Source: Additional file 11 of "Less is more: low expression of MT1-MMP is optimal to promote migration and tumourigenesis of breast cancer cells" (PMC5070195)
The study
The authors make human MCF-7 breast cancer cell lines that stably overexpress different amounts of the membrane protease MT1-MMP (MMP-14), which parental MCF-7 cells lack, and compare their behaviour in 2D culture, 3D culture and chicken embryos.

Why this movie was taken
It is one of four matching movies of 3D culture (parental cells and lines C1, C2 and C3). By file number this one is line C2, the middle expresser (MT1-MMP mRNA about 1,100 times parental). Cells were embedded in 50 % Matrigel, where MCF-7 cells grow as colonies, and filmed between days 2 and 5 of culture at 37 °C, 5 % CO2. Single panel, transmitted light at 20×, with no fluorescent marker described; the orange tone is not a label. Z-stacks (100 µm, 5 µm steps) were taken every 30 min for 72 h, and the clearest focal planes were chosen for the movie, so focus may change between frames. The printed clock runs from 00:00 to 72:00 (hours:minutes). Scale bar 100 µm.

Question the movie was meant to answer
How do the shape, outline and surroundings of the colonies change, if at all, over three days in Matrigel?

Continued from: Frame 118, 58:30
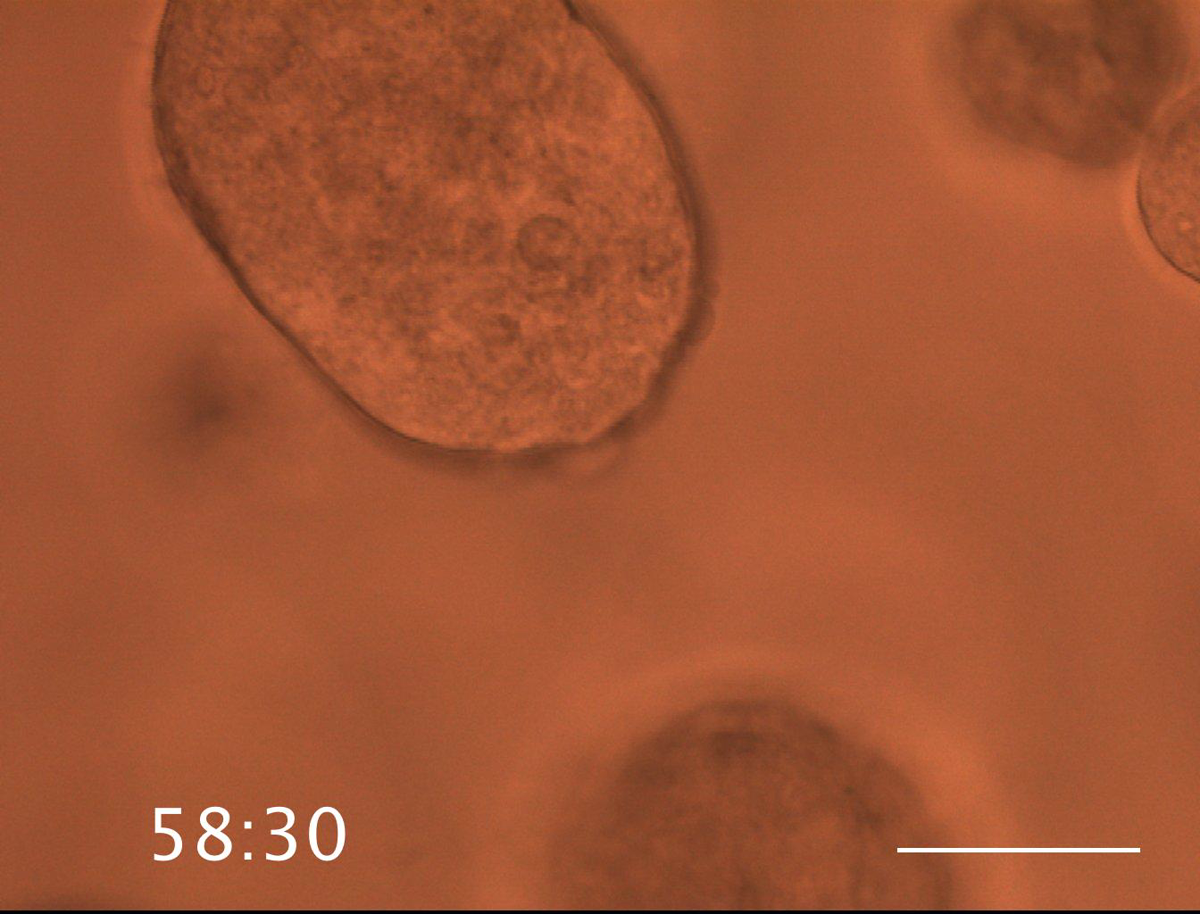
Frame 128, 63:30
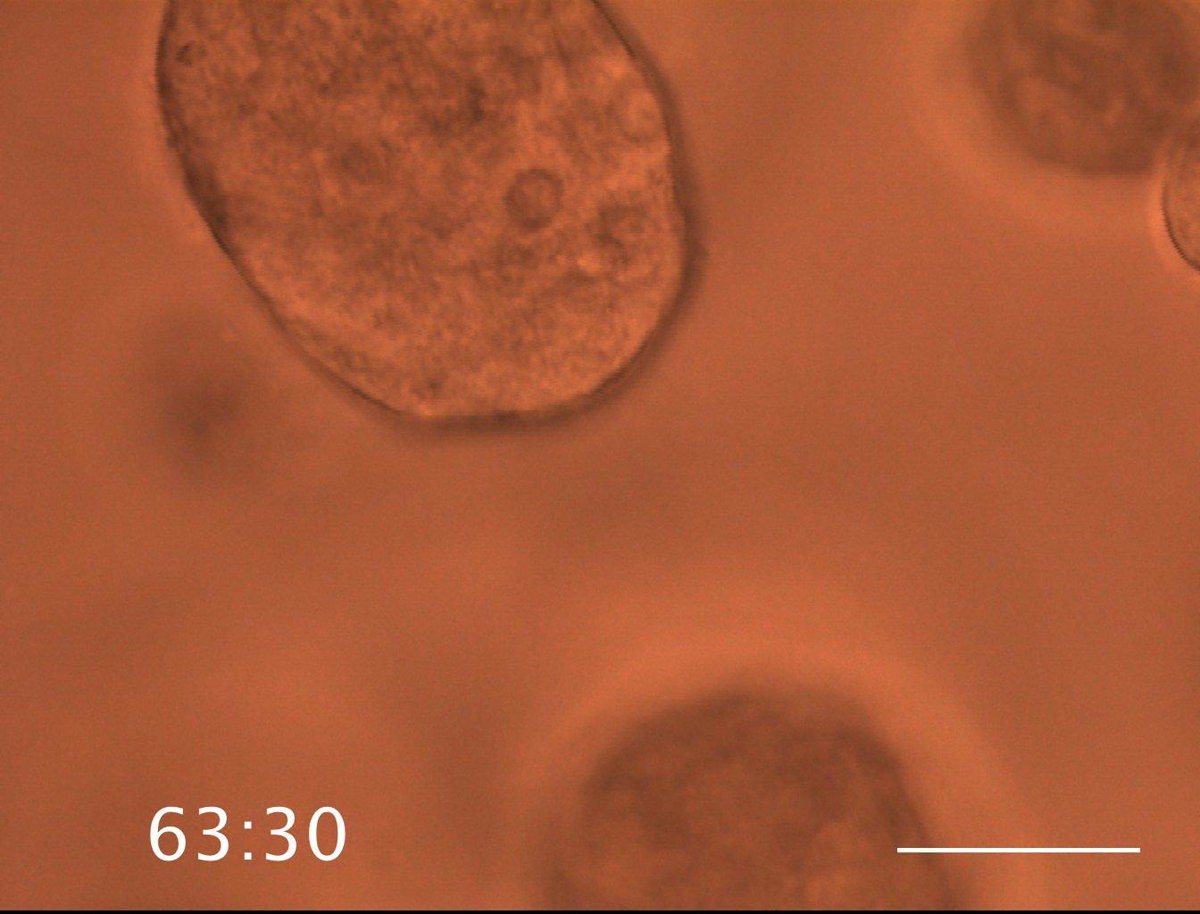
The merged colony keeps drawing in its far end, now as a displacement of tissue as well as a rounding of the surface. The tip retreats about 13 µm in five hours while the blurred gel particle beside it hardly moves. The internal ring travels about 18 µm the same way, fairly steadily, so cells are probably being carried toward the joined mass by cortical tension, though migration of the whole colony, partly outside the field, could contribute. The pale tip bulge and flank scallops are gone by 59:30, leaving a smooth border; only a small flank bump appears at 62:30 and shrinks by 63:30. None visibly detaches.

The ring's rim darkens, and its persistence still favours a vacuole, cavity or dying cell. A second ring near the flank is visible from 59:30 onward, which weakens my reading of it as a bulge seen face-on.

The right-hand pair retreats another 10 µm or so together, while the lower colony barely advances. No new contact forms, and no track appears.

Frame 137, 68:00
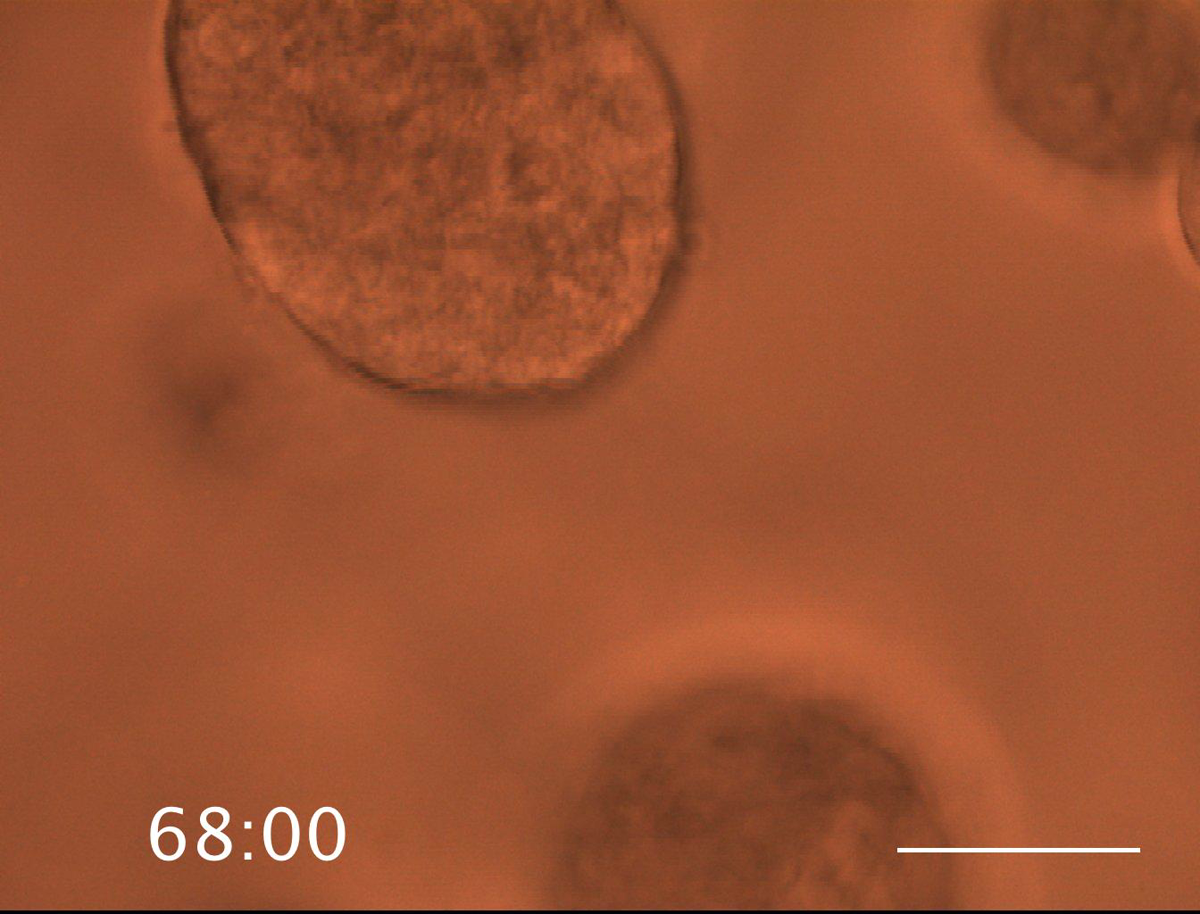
The merged colony is still hauling its far end toward the part beyond the field, now as an intact block of tissue. The tip and the internal ring each retreat about 10 µm in 4.5 hours, mostly after 64:00, and stay the same distance apart, while the blurred gel particle beside them stays put. This favours bulk movement of tissue, by cortical tension shortening the colony or by migration of the whole, over local retraction of the tip; with the other end hidden, the two cannot be separated. The angular corner at the tip also rounds off, as tension would predict.

The ring loses contrast but persists; the one near the flank is sharpest at 64:00 and lost by 66:00. Collapse, rotation or refocusing could explain this. Only slight flank bumps appear by 68:00.

The gap to the lower colony widens slightly to about 120 µm, and the sharp right-hand colony retreats about 6 µm more. Attraction therefore seems weak or absent here. No cell visibly escapes, and no track appears.

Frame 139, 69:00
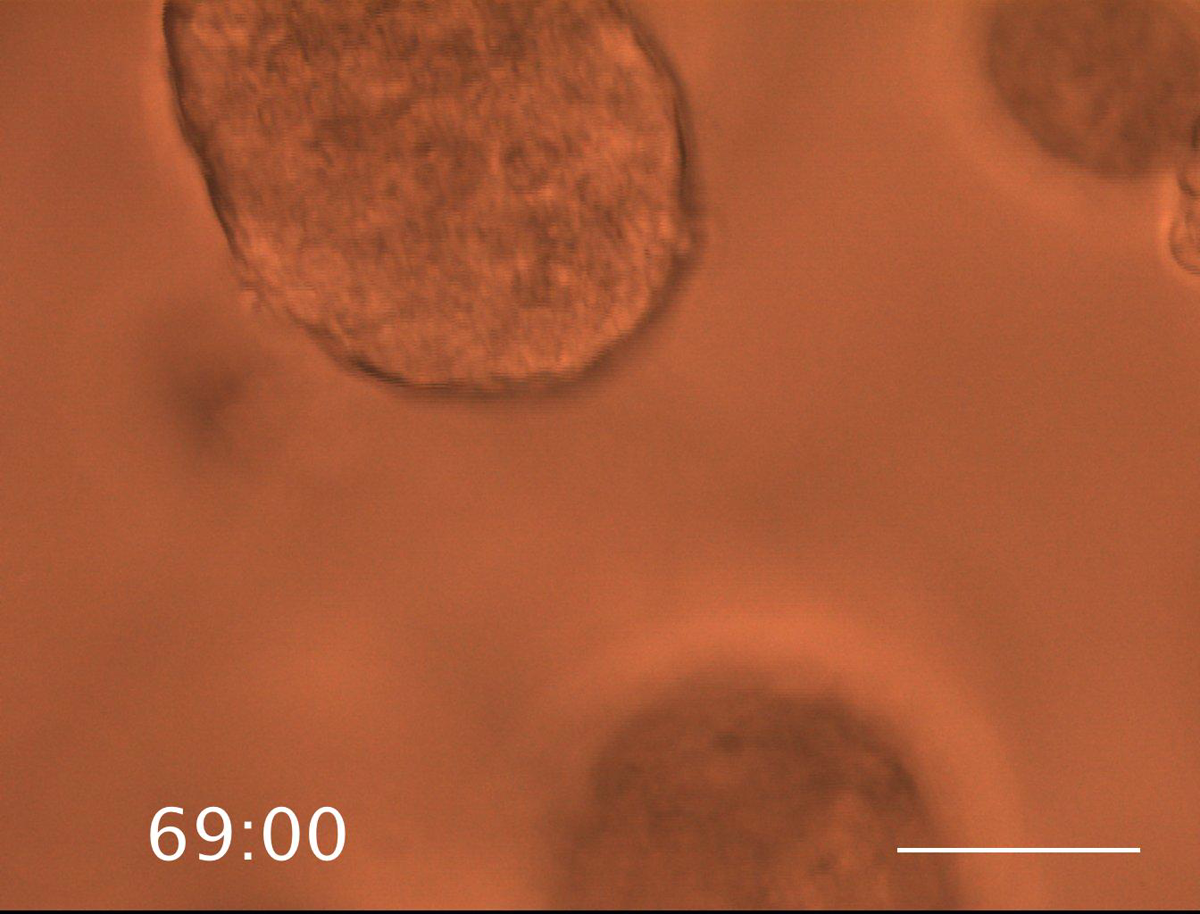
The merged colony is still drawing its tissue in, slowly, while its surface stays active. Its tip retreats only about 1–3 µm over this hour and the internal ring shifts slightly the same way, so the hauling seen until 68:00 continues at about its earlier pace of 2–3 µm/h or a little slower. The ring is clear again at 68:30, so its earlier loss of contrast was probably a matter of focus, not collapse.

On the flank facing the blurred gel particle, a thin-walled, pale bulge appears by 68:30, about 20 µm along the border and only some 5 µm high. By 69:00 only a small rough patch remains. That speed and clear interior suggest a bleb, cytoplasm pushed out where membrane briefly parts from its actomyosin cortex, then retracted. A small bump on the opposite flank becomes slightly more distinct.

The sharp right-hand colony changes most: its visible edge, a smooth arc until 68:30, breaks into rounded lobes by 69:00, the clearest about 20 µm, roughly one cell. Bulging or partial extrusion is likely, although colony rotation is possible with so little in view. Nothing visibly detaches, and no track appears.

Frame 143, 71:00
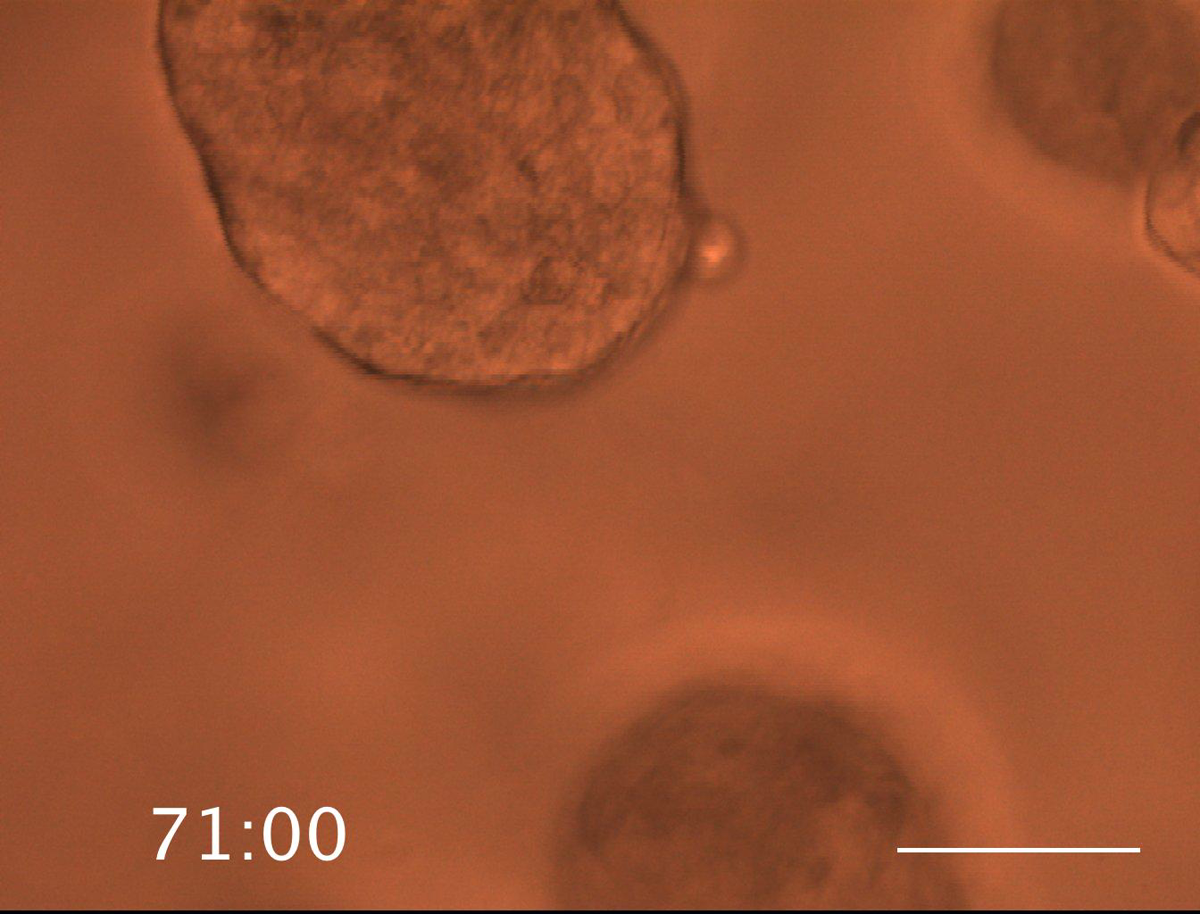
The merged colony is pushing a rounded body out of its flank, probably a cell being extruded. The small bump seen there at 69:00 becomes a pale knob by 70:00 and a bright, round body about 15–20 µm wide by 71:00, with the colony border drawn into a short peak beneath it. Persistence over at least an hour suits partial extrusion, perhaps of a dying cell squeezed out by its neighbours, better than an ordinary bleb; a large, long-lived bulge remains possible. It still seems attached, so escape is unproven. On the opposite flank, the rough patch left by the earlier bleb smooths over.

Inside, the long-lasting ring fades to a small dark spot while another outline, about 25 µm, sharpens nearer the tip at 70:30 and blurs again. Changing focus could explain both. The tip draws in about another 2 µm by 69:30 and then stands still, so the hauling pauses only now.

The right-hand colony reverses its retreat: its lobes give way to one broad, smooth bulge reaching about 10 µm further into view, by outgrowth or rotation. The gel shows no track.

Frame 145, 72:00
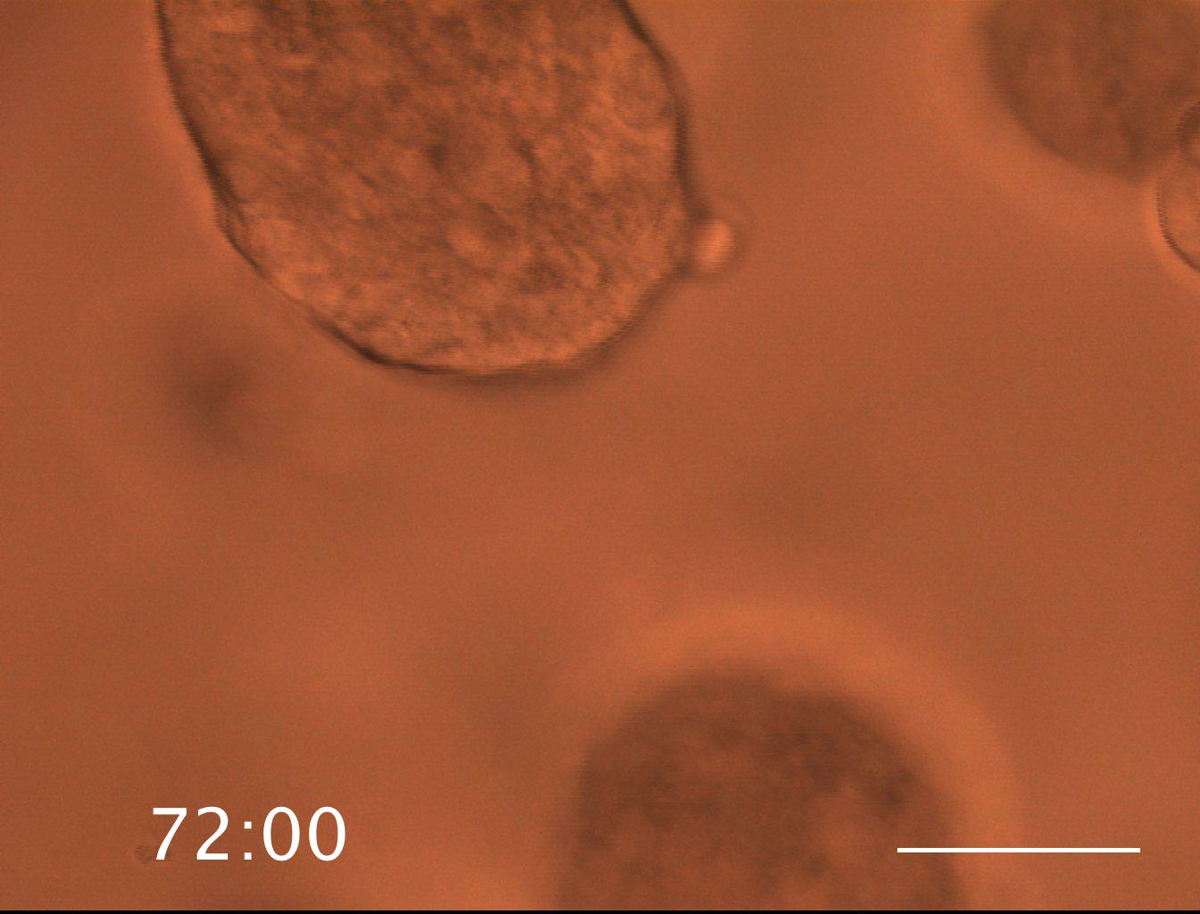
The merged colony resumes hauling its tissue toward the part beyond the field. Its tip holds until 71:30, then draws in about 5 µm by 72:00 while the blurred gel particle beside it stays put, so the pause was one phase of an episodic movement. The rounded body on its flank persists the whole hour, rides with the border and remains joined by a short peak. At two hours or more it outlasts an ordinary bleb, which favours a partly extruded cell, though its fate is unseen. The right-hand colony retracts about 5 µm, mostly by 71:30, so its bulge was brief.

Over three days, this line ends with fewer, larger and mostly smooth-edged colonies. They moved, bulged and repeatedly coalesced, but no cell visibly invaded the gel and no track appeared. MT1-MMP may have helped by clearing matrix between colonies or altering adhesion, but a defocused pair also appears to merge in the matching parental movie, so the protease is probably not essential for coalescence itself.

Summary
MT1-MMP-expressing MCF-7 cells behave here as cohesive, mobile epithelial colonies. At 00:00 they form small separate colonies, the largest sharp one about 75 µm across. Colonies then travel through Matrigel, sustaining up to about 15 µm/h for hours, while distant bodies hardly move. Integrin traction probably drives this.

Colonies that meet fuse: two by 10:00–14:30, a third by 20:30–22:00, a fourth at 42:00–43:00 and a fifth at 51:00–52:30. Each time a cleft becomes a notch and then a smooth outline, as expected if cadherin contacts spread and cortical tension rounds the tissue. The host reaches about 145 µm by 25:00 and about 200 by 150 µm by 45:00; fusion explains much of this, with proliferation probably adding.

Rounded lobes of about 20–35 µm swell and retract repeatedly, most strikingly at 28:00 and 35:00–39:00. From about 59:00 the merged colony draws its far end in by roughly 30 µm, at 2–3 µm/h with a pause at 69:30–71:30, and from 70:00 it carries a rounded body on its flank. Cadherin, tension and protease activity are inferred, not labelled.

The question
The movie answers the question partly. Shape and outline change clearly: small, sometimes lobed colonies (00:00) become fewer and larger, compact at 25:00, still showing a fusion hollow at 45:00 and mostly smooth at 58:30. Lobes and knobs are local and usually transient; the flank body at 72:00 still appears attached. I saw no sustained invasive strand and no cell clearly escaping.

The surroundings are answered poorly. No tracks or cavities are visible, but transmitted light cannot show molecular cleavage, selected focal planes can hide thin protrusions, and the largest colonies leave the field.

The matching movies limit what can be credited to MT1-MMP. Lines C1 and C3 also show colonies fusing, and one defocused parental pair appears to merge, though over about ten hours from first overlap rather than one or two. Parental colonies travel more slowly, at roughly 2–6 µm/h, and their outlines become lobed after about 40:00, whereas the C2 host stays mostly smooth. With one field per line, these differences are only suggestive.

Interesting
Colonies may attract each other. Both partners closed the gap at 25:00–30:00, but at 14:30–20:30 a neighbour drifted about 30 µm the other way and later pairs paused or retreated, so confidence is low to moderate. Beads in the gel for traction-force mapping, plus integrin or myosin inhibitors, would test mechanical coupling; in other tumour lines in Matrigel an antibody to β1-integrin blocked coalescence [PMC4366230]. Chemokine-receptor blockade would test a chemical cue.

Fusion behaves like coalescing liquid, with notches smoothing within hours. I am confident of fusion, less so of the mechanism. That earlier study scored MCF-7 as non-coalescing [PMC4366230], so how often parental colonies fuse deserves counting over many fields. E-cadherin blocking, differently labelled colonies to track mixing, and a catalytically dead MT1-MMP or MMP inhibitor would show whether adhesion, tension or clearance of intervening matrix sets the rate.

The merged colony may extrude cells. The flank body lasts at least two hours to 72:00, longer than an ordinary bleb, and an internal ring of about 22 µm persists from 55:30 for many hours, possibly a vacuole, cavity or dying cell. Confidence is low to moderate. Membrane and nuclear labels, a caspase reporter and longer confocal imaging would identify both.

